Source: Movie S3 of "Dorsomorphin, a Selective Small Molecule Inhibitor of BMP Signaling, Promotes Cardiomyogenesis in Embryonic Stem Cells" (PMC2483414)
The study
The authors treat mouse ES cells with dorsomorphin (2 µM in the main experiments) or DMSO vehicle around the start of differentiation, and test how this affects formation of heart muscle and other mesodermal cell types.

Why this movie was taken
It illustrates the 96-well assay. About 500 ES cells per uncoated round-bottom well aggregate into one embryoid body (EB), and each well is checked under the microscope on days 8 to 12 for spontaneously contracting cells. The caption says this EB came from dorsomorphin-treated cells; the text cites the movie beside a sentence on DMSO controls, but the caption is followed here. One greyscale transmitted-light view, no fluorescent marker visible, no control panel. Cell line (CGR8 or R1), treatment window, day and frame interval are not stated for this movie. No clock is printed; 248 frames, about 80 distinct. Scale bar 100 µm.

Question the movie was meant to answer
Does this embryoid body show spontaneous contraction or not, and if so, where and how regularly?

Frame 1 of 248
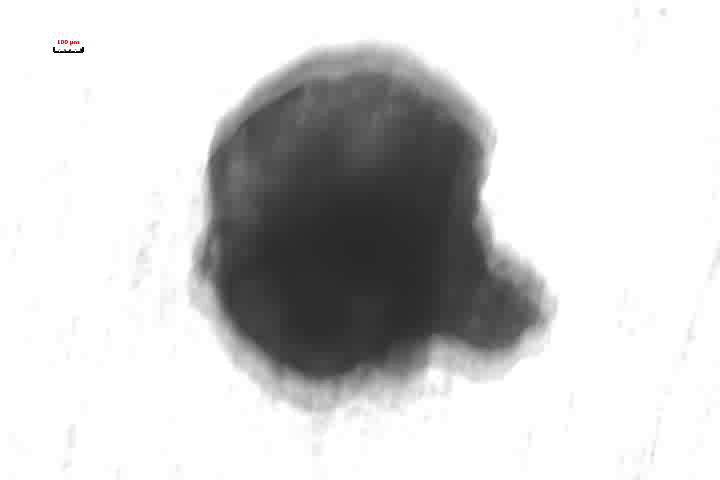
About 500 ES cells, unable to attach to the uncoated well, have stuck together and proliferated into this embryoid body, now roughly 1 mm across by the scale bar. Its core is many cell layers thick and blocks most of the light, and a smaller lobe juts out from one side. The opening image is too coarsely compressed to show tissue layers: the pale, soft rim may be smear, so whether an outer epithelium such as the endoderm layer of other embryoid bodies is present cannot yet be judged. The frayed edge beneath may be loose or shed cells.

In such aggregates, BMP, Wnt and Nodal signals normally pattern mesoderm, and some of it becomes cardiomyocytes. These fire spontaneously through pacemaker currents and calcium cycling; calcium released from the sarcoplasmic reticulum drives actomyosin sarcomeres, and gap junctions spread each beat. Dorsomorphin blocks the BMP type I receptors ALK2, ALK3 and ALK6, reducing SMAD1/5/8 phosphorylation, and it also inhibits AMPK. Because BMP can promote or restrain cardiac fate depending on timing, the effect of early inhibition has to be tested.

A single frame cannot show beating, and absorbance alone cannot identify muscle. Contraction would appear as repeated, local inward pulls of the margin or lobe that relax back, whereas drift would move the whole body together.

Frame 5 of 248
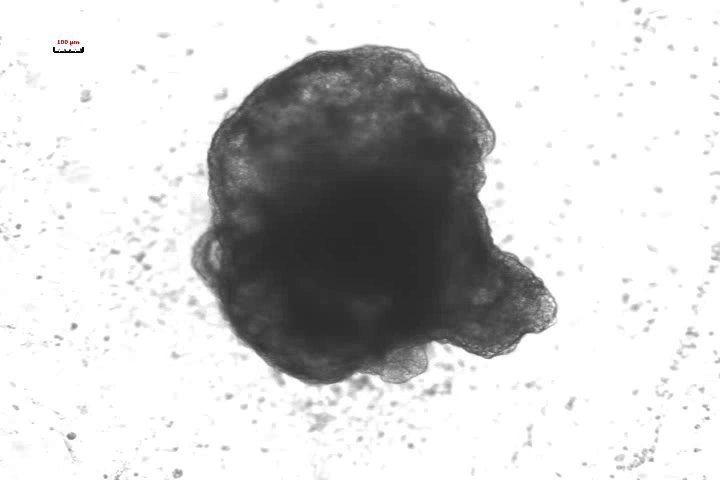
The embryoid body has not visibly moved or changed shape: the sudden detail is the video compression clearing, so this frame is the better reference for detecting a beat. Its tissue is bounded by a thin, scalloped outer layer, consistent with an epithelium; in other mouse embryoid bodies the outer cells form a polarised primitive endoderm layer (PMC3994041), but nothing here marks that identity. The frayed lower edge resolves into a small translucent lobule with loose cells or debris beyond it.

The aggregate is not uniform. Paler patches away from the opaque core mark thinner or less dense tissue, perhaps early cavities, and a small pouch on the side opposite the large lobe encloses a clear space, like a fluid-filled cyst. Many separate particles lie around the body, probably cells that never joined it or were shed, some perhaps dying.

None of these features identifies cardiomyocytes. The thin lobes and margin should show a local pull most readily, whereas contraction deep in the core could be hidden.

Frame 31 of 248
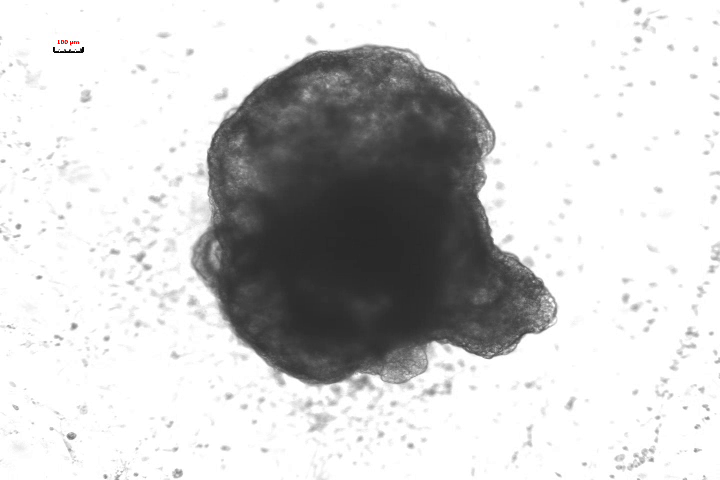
The embryoid body makes no contraction over this stretch. Its scalloped outer layer, large lobe, translucent lobule and cyst-like pouch keep their outlines. The thick main mass only settles by a little under 1 µm over the first images and then holds, which could be the tail of a contraction that ended before the recording, and around frame 28 the lobe slips about 0.3 µm toward the main mass for a single image. Both are near the limit of detection, so I do not count either as a beat.

A large group of electrically coupled cardiomyocytes near the surface would probably tug its neighbours at each calcium release, so no such group fired visibly here. That does not establish that heart muscle is absent. Beating in embryoid bodies can be slow or come in bursts, and this stretch contains only about eight distinct images at an unknown interval, so it could fall within a pause or miss a brief twitch. Cardiomyocytes could also be too few, too immature or too deep in the opaque core to move the surface.

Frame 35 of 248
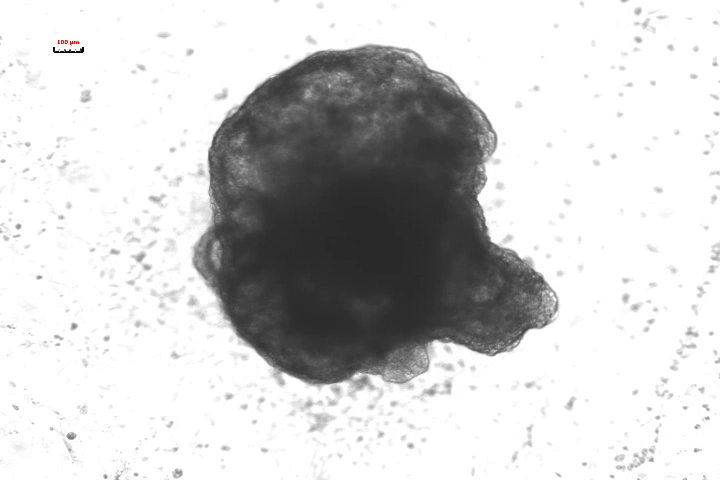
The embryoid body is now folding on itself, the first movement that looks like active contraction. The large lobe swings toward the main mass, its tip travelling about 17 µm, while the tissue in the cleft between them draws inward by roughly 10-15 µm. The rounded bulge on the far side of the cleft moves about 8 µm, both outward and toward the lobe, so the two flanks close on the cleft like a hinge. The rest of the main mass follows, by about 8 µm across its dome and 4-5 µm at the margin and pouch opposite. Because the loose cells stay in place and the two flanks turn in opposite directions, stage or fluid drift does not explain this.

The tissue is compressed most strongly at the cleft, so probably a coupled group of cardiomyocytes near the base of the lobe has fired and shortened together, with the cohesive tissue and outer layer carrying the pull to neighbours. The source could also lie deeper, since the opaque core hides its own motion. The stillness before would then be a pause, not absence of muscle. Recoil and repetition are still needed to call this a beat; slow reshaping would not spring back.

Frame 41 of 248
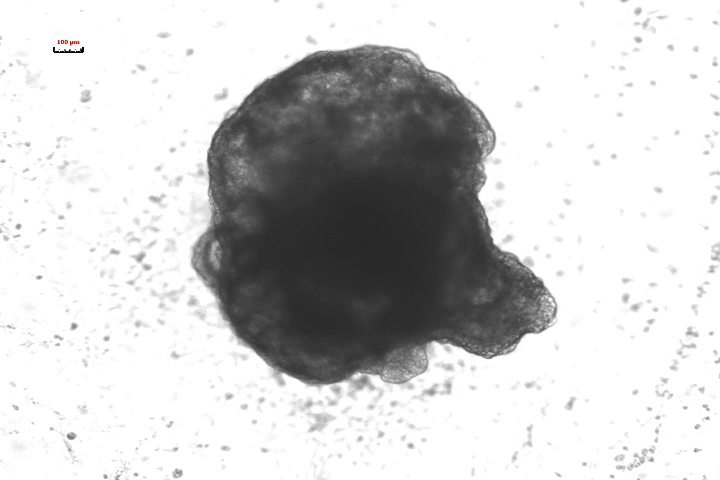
The embryoid body is now relaxing, which supplies the recoil the last note lacked, and it does so in two steps. The lobe and the cleft tissue go first: within one distinct image the cleft is back at its resting position and the lobe tip has covered about 13 of its 17 µm. The bulge and the dome of the main mass are then still displaced, by 7-9 µm, and they return only in the image after that. The loose cells nearby stay put.

A pull that reverses this quickly argues against slow reshaping and favours one contraction-relaxation cycle of a coupled cardiomyocyte group near the lobe base. Probably calcium is being pumped back into the sarcoplasmic reticulum by SERCA and exported by the sodium-calcium exchanger, so myosin releases actin and the stretched tissue springs back. The late return of the main mass could be viscous lag of a large, thick tissue, or a part of the muscle on that side that shortens and lets go later. One twitch does not show rhythm: a second pull at the same site is still needed.

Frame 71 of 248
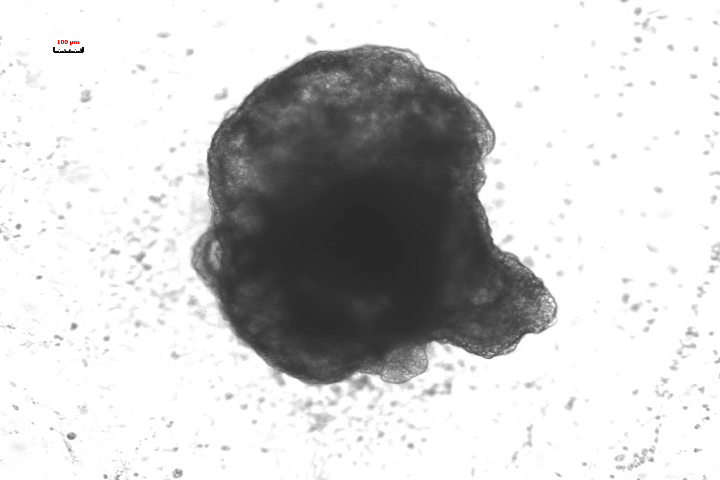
The embryoid body is back at rest. The bulge and dome creep home over their last 1-2 µm during the first images and the lobe base keeps no residual shortening, which fits a complete relaxation: the contractile cells have let go and the surrounding tissue has returned viscoelastically to its resting shape. No second large pull begins.

The pause is not perfectly silent. At frame 61 the large lobe slips about 0.7 µm toward the main mass along its neck and is back by the next distinct image, while the loose cells do not move. This is a twentieth of the main twitch and differs in direction, without the swing into the cleft, so it may be a few muscle cells elsewhere in the neck firing late or on their own; one occurrence cannot decide.

If cardiomyocytes drive the main twitch, they are probably in diastole, with cytosolic calcium low while pacemaker cells drift slowly toward threshold through HCN current and spontaneous calcium release. So far the record holds one large contraction, so neither a rate nor regularity can be assigned.

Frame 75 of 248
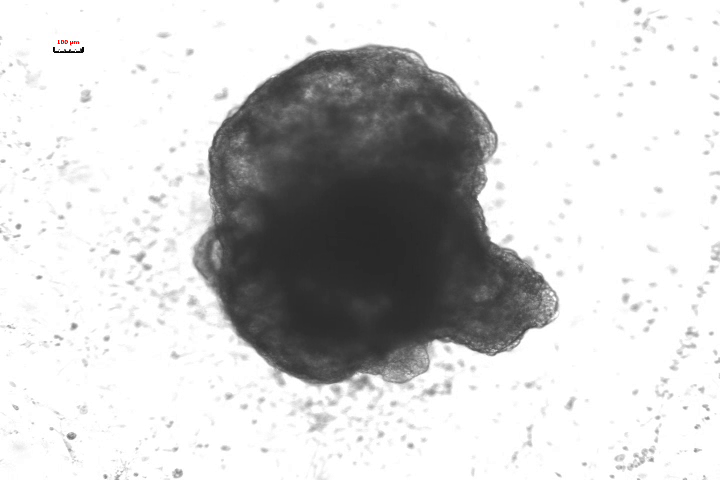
The embryoid body contracts again at the same site, which is the repetition earlier notes required. The cleft tissue at the lobe base draws inward by roughly 10-15 µm, the large lobe swings about 18 µm toward the main mass, and the bulge across the cleft moves about 10 µm outward and toward the lobe. The dome of the main mass shifts by a similar amount, and the far margin and its pouch follow by 5-6 µm, probably towed passively, while the loose cells stay put.

Such a close match to the first twitch suggests that the same coupled group fired, probably when a pacemaker cell reached threshold and calcium release spread through gap junctions, shortening the sarcomeres together. This makes spontaneous beating the best reading, with cardiomyocytes the likely source, although no marker excludes other contractile cells. The two onsets lie about 40 frames apart, giving a first interval; regularity needs a third beat. Relaxation of this one has not yet been seen.

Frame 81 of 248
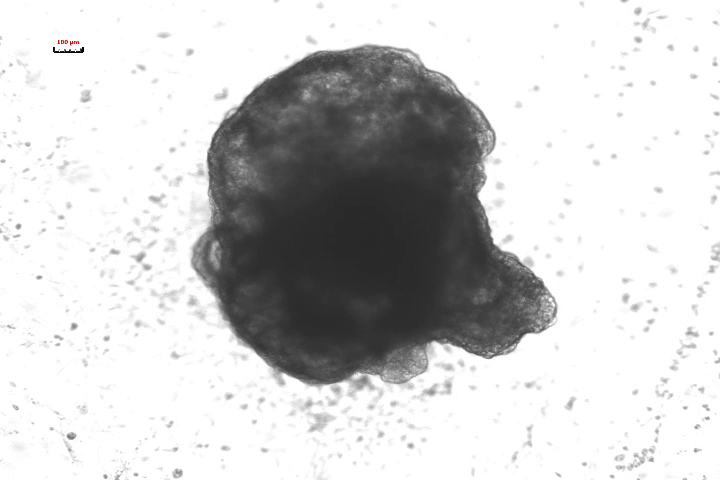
The embryoid body relaxes again, completing a second contraction-relaxation cycle, and again in two steps. The cleft tissue at the lobe base springs back by roughly 10-15 µm and the large lobe drops about 16 µm away from the main mass, both almost entirely by the next distinct image. The bulge across the cleft has then given back only about 3 of its 10 µm and loses most of the rest, about 6 µm, in the image after that, together with the dome behind it. The loose cells stay put.

Both twitches now share site, direction, order of return and a recoil within about six frames, as expected if the same coupled cells take part each time and clear their calcium at a similar rate. The late return of the main mass is probably passive, because thick, viscoelastic tissue would lag once myosin lets go, although later release by some muscle cells would look the same. Images come too sparsely to time contraction against relaxation. This strengthens the case for spontaneous beating, probably by cardiomyocytes, but regularity still rests on one interval.

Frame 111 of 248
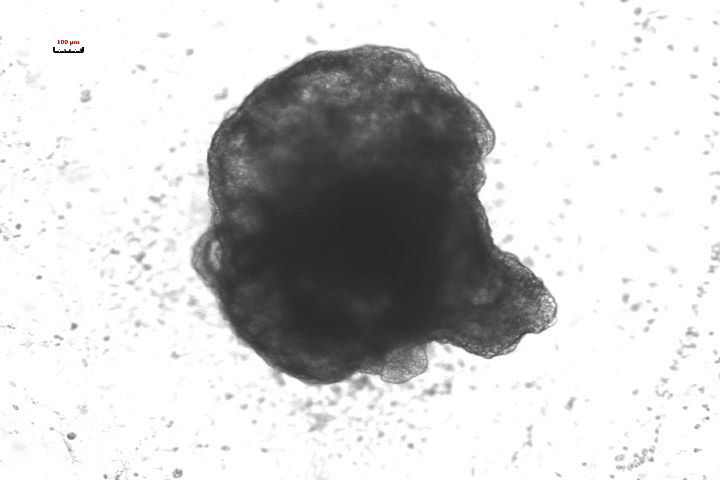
The embryoid body is resting again after its second large contraction. The bulge and dome creep back over their last 1-2 µm, and the cleft tissue and lobe return to the same resting shape as after the first beat, so tension is not visibly building up from one to the next, as incomplete calcium removal might cause.

The small slip seen in the first pause recurs. At frame 101 the lobe again moves about 0.7 µm toward the main mass along its neck for one distinct image and returns. It comes about 26 frames after the large beat, as before, and without the swing into the cleft. A fixed delay suggests that the two movements are linked: perhaps a small muscle group in the neck excited late, or one with its own pacemaker running at the same rate. An after-contraction of the main group would be expected to repeat its direction, so that is less likely.

This pause has now lasted about 30 frames, matching the first one. That fits a slow pacemaker that resets after each firing, although a pause that has not yet ended cannot prove it. If it is regular, the next large contraction should start at about frame 115; a much longer silence would favour irregular or burst-like firing.

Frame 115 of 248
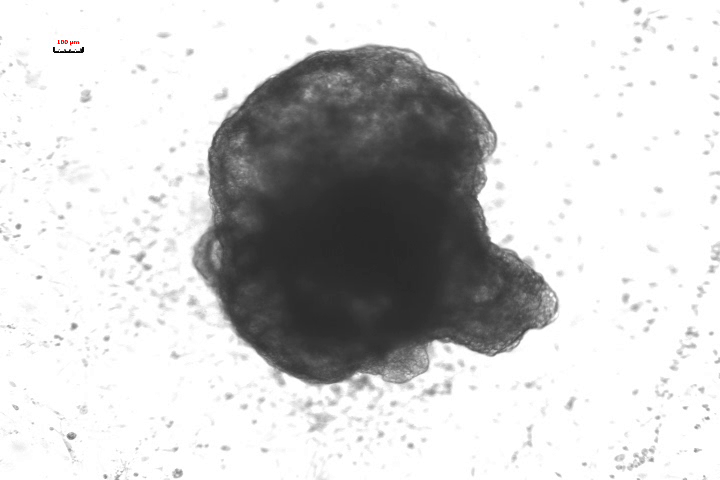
The embryoid body contracts a third time, at the onset predicted from the first interval. The tissue in the cleft at the lobe base again draws inward by roughly 10 µm, the large lobe swings about 15 µm toward the main mass, and the bulge across the cleft moves about 7 µm outward and toward the lobe. The dome follows by about 7 µm and the far pouch by 4-5 µm. The loose cells stay put, and motion is strongest on the two flanks of the cleft, so the main pull still comes from one local site.

The onsets now lie about 40 frames apart twice, within the few-frame spacing of distinct images. This supports one steady pacemaker source, probably immature cardiomyocytes whose membrane and calcium clocks recover over a similar time after each firing, and weakens the irregular or burst-like alternative. The similar displacement suggests that the coupled group is recruited to a similar extent each time. Three contractions are still few, the rate in real time is unknown, and without a control this single body cannot show what dorsomorphin did.

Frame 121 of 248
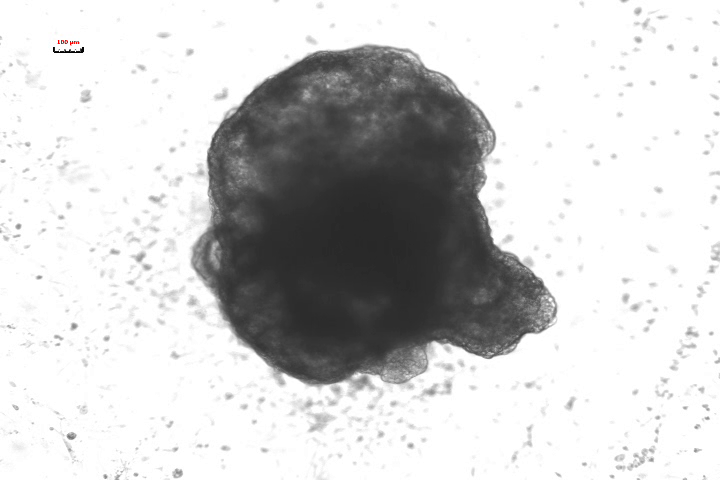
The embryoid body relaxes from its third contraction, so this beat too has a recoil. The cleft tissue at the lobe base is back at rest and the large lobe has dropped away by about 11 µm within one distinct image. The bulge across the cleft does not follow: it moves a further 3 µm or so outward and toward the lobe, to nearly 10 µm, and only in the image after that does it retreat by about 8 µm, with the dome behind it. The loose cells stay put.

The lobe returned before the bulge in the first two beats as well. Such a repeatable order, with the main mass reaching its greatest displacement later, is expected if a large, thick tissue responds to the pull through viscous drag. A part of the muscle on that side that contracts and releases later could look the same. The similar recoil time suggests that calcium removal is not slowing from beat to beat, though the images are too sparse to detect small changes. If the pacemaker holds its interval, the next contraction should begin near frame 155.

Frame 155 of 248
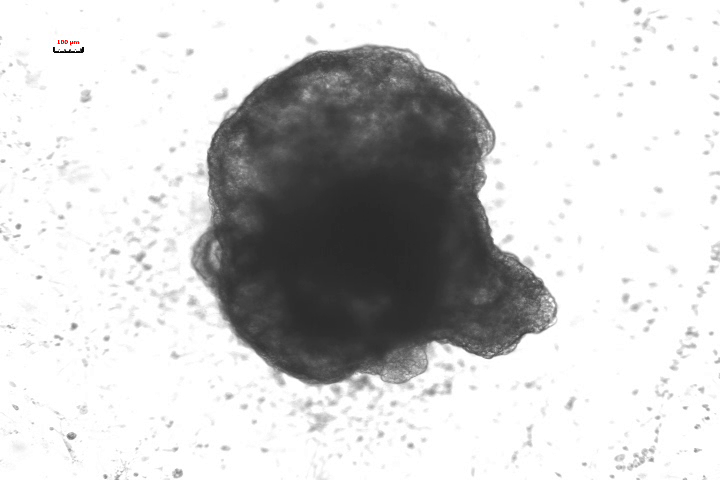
The embryoid body is resting after its third contraction, and the fourth has not visibly begun at frame 155, where I expected it. The bulge and dome creep back over their last 2 µm, and the cleft and lobe leave no residual shortening, so the contractile cells have let go fully again. The small slip of the lobe toward the main mass recurs at frame 141, by about 0.7 µm for one distinct image and again 26 frames after the large beat. Three repeats at one delay make chance or noise unlikely and favour a weak second contraction in the lobe's neck that is timed to the main rhythm.

This pause, about 34 frames so far, is already slightly longer than the two before it. The delay is no larger than the few-frame spacing of distinct images, so it does not yet argue against a steady pacemaker. Small variation is also expected biologically, because in immature cardiomyocytes the time to threshold depends on randomly timed local calcium releases and small pacemaker currents. A contraction within the next few frames would keep the rhythm nearly regular, whereas a much longer silence would suggest that the pacemaker is slowing, skipping a beat or ending a burst.

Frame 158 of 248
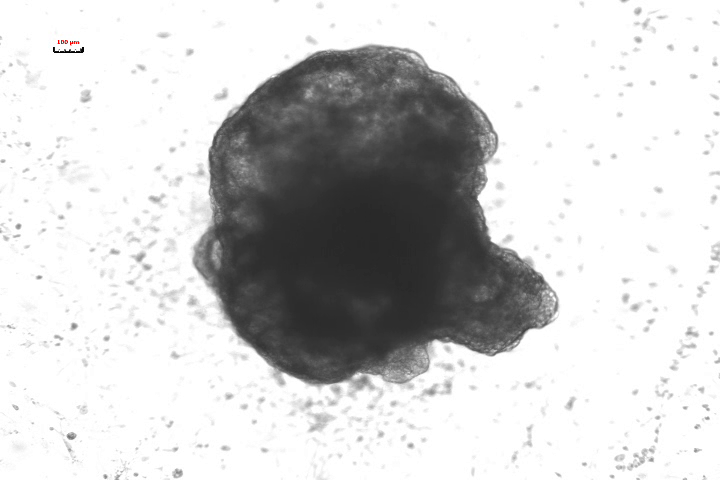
The embryoid body contracts a fourth time, one distinct image after the predicted frame. The tissue in the cleft at the lobe base draws inward by roughly 10 µm, the large lobe swings about 17 µm toward the main mass, and the bulge across the cleft moves about 12 µm outward and toward the lobe. The dome follows by 11-12 µm and the far margin and its pouch by about 6 µm, probably towed through the cohesive tissue, while the loose cells stay put.

The onsets are now about 40, 40 and 43 frames apart, so the last pause was not a skipped beat or the end of a burst. The main mass is further displaced than in the earlier first images of a beat, while the lobe is no more so. That is what a later moment in the twitch would look like, so this beat probably began well before frame 158, between two images, and was hardly late. A steady pacemaker driving one coupled group, probably immature cardiomyocytes, remains the best explanation for the large pull. Recoil of this beat has not yet been seen.

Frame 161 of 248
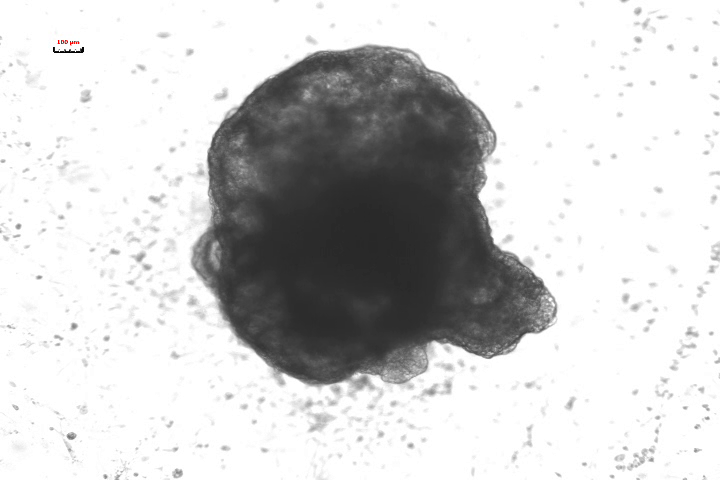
The embryoid body relaxes from its fourth contraction, so this beat also has a recoil. The tissue in the cleft at the lobe base is back at rest and the large lobe has dropped about 15 µm, to within 1-2 µm of its resting position. The far margin and its pouch slip back by about 5 µm while the loose cells stay put, as expected if they had been towed and not contracting themselves.

The lobe's return again happens within one distinct image, so calcium removal and release of actin by myosin remain fast compared with the pause. The bulge across the cleft has retreated by about 7 of its 12 µm but is still 5 µm from rest, and the dome lags similarly. The lobe-first order therefore holds here too; the main mass has simply come further back because this beat was imaged at a later moment. Viscous drag in the thick tissue remains a likely cause, with later release by some muscle cells the alternative. Four beats now favour a near-regular pacemaker, probably in cardiomyocytes; whether relaxation is complete needs a later frame.

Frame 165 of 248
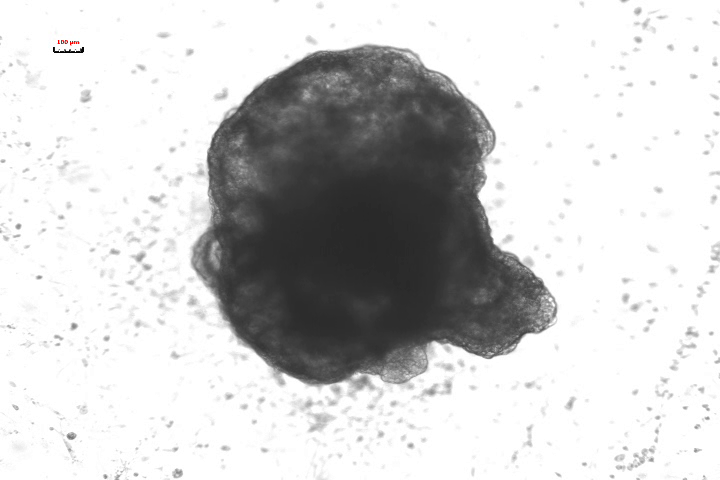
The embryoid body is finishing its relaxation from the fourth contraction. The bulge across the cleft retreats by another 4 µm and the dome of the main mass by about 3 µm, to within about 1 µm of rest, while the large lobe, far margin and pouch move by 1 µm or less. No new pull begins.

The contractile cells at the lobe base had therefore probably released most of their force by frame 161, with cytosolic calcium largely cleared. The remaining movement is probably viscoelastic return of the thicker tissue, although slower release by a few muscle cells could look similar. As in the earlier beats, the lobe goes home first and the main mass last. The system is now re-entering its pause; if the 40-43 frame spacing holds, the next contraction should start around frames 198-201.

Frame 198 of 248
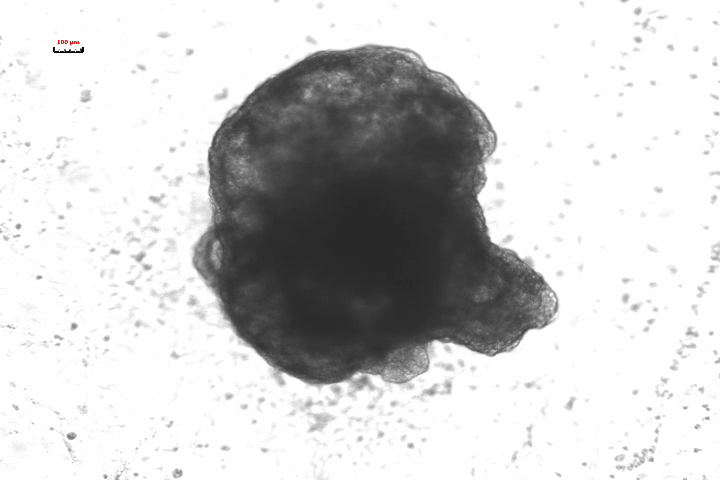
The embryoid body contracts a fifth time at frame 198, the early edge of the predicted window, after a pause in which it made no large pull. The small lobe slip reappears in that pause only weakly, about 0.3 µm at frame 185, 27 frames after the fourth onset; the images may have missed its peak. In the fifth beat the cleft tissue at the lobe base draws inward by roughly 10 µm, the large lobe swings about 15 µm toward the main mass, and the bulge across the cleft moves about 7 µm outward and toward the lobe. The far pouch follows by 4-5 µm, while the loose cells stay put.

The onsets are now about 40, 40, 43 and 40 frames apart. Every part of the body is displaced almost exactly as at frame 115, so both beats were caught at nearly the same moment, and the two cycles between them took about 83 frames, or 41-42 each. The late fourth beat was therefore mostly a matter of sampling, and any slowing since the first intervals of about 40 is only a frame or two. The repeated site and direction suggest that the same coupled group, probably cardiomyocytes, recovers fully each cycle. Recoil of this beat has not yet been seen.

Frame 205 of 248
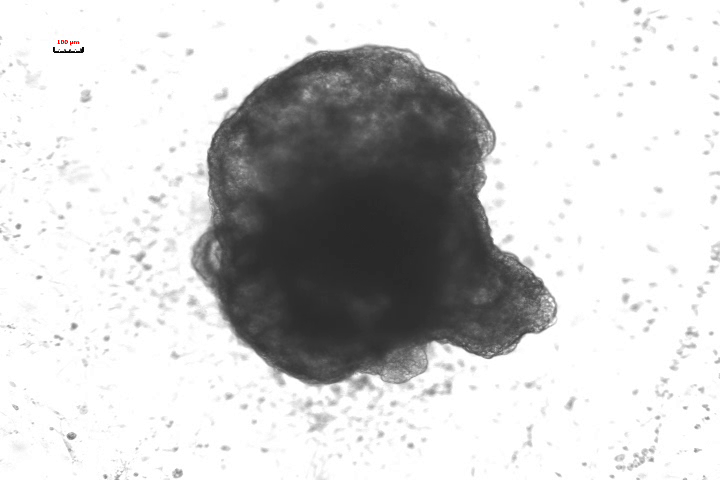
The embryoid body relaxes from its fifth contraction, so every large pull seen so far has been followed by a recoil. The large lobe drops about 11 µm away from the main mass by the next distinct image and another 3-4 µm in the one after, and the tissue at its base is back at rest almost at once. The bulge across the cleft meanwhile moves a further 2-3 µm outward and toward the lobe, to nearly 10 µm, and retreats by about 8 µm only in the second image, with the dome behind it. The far pouch slips back by about 4 µm, while the loose cells stay put.

The same sequence followed the third beat, so the lobe-first order is not a sampling accident. The thick main mass probably lags through viscous drag, although later contraction and release by some muscle cells remains possible. The return is as quick as before, so calcium removal in the likely cardiomyocytes shows no obvious slowing across five beats. If the pacemaker keeps its period, the next contraction should begin around frames 238-241.

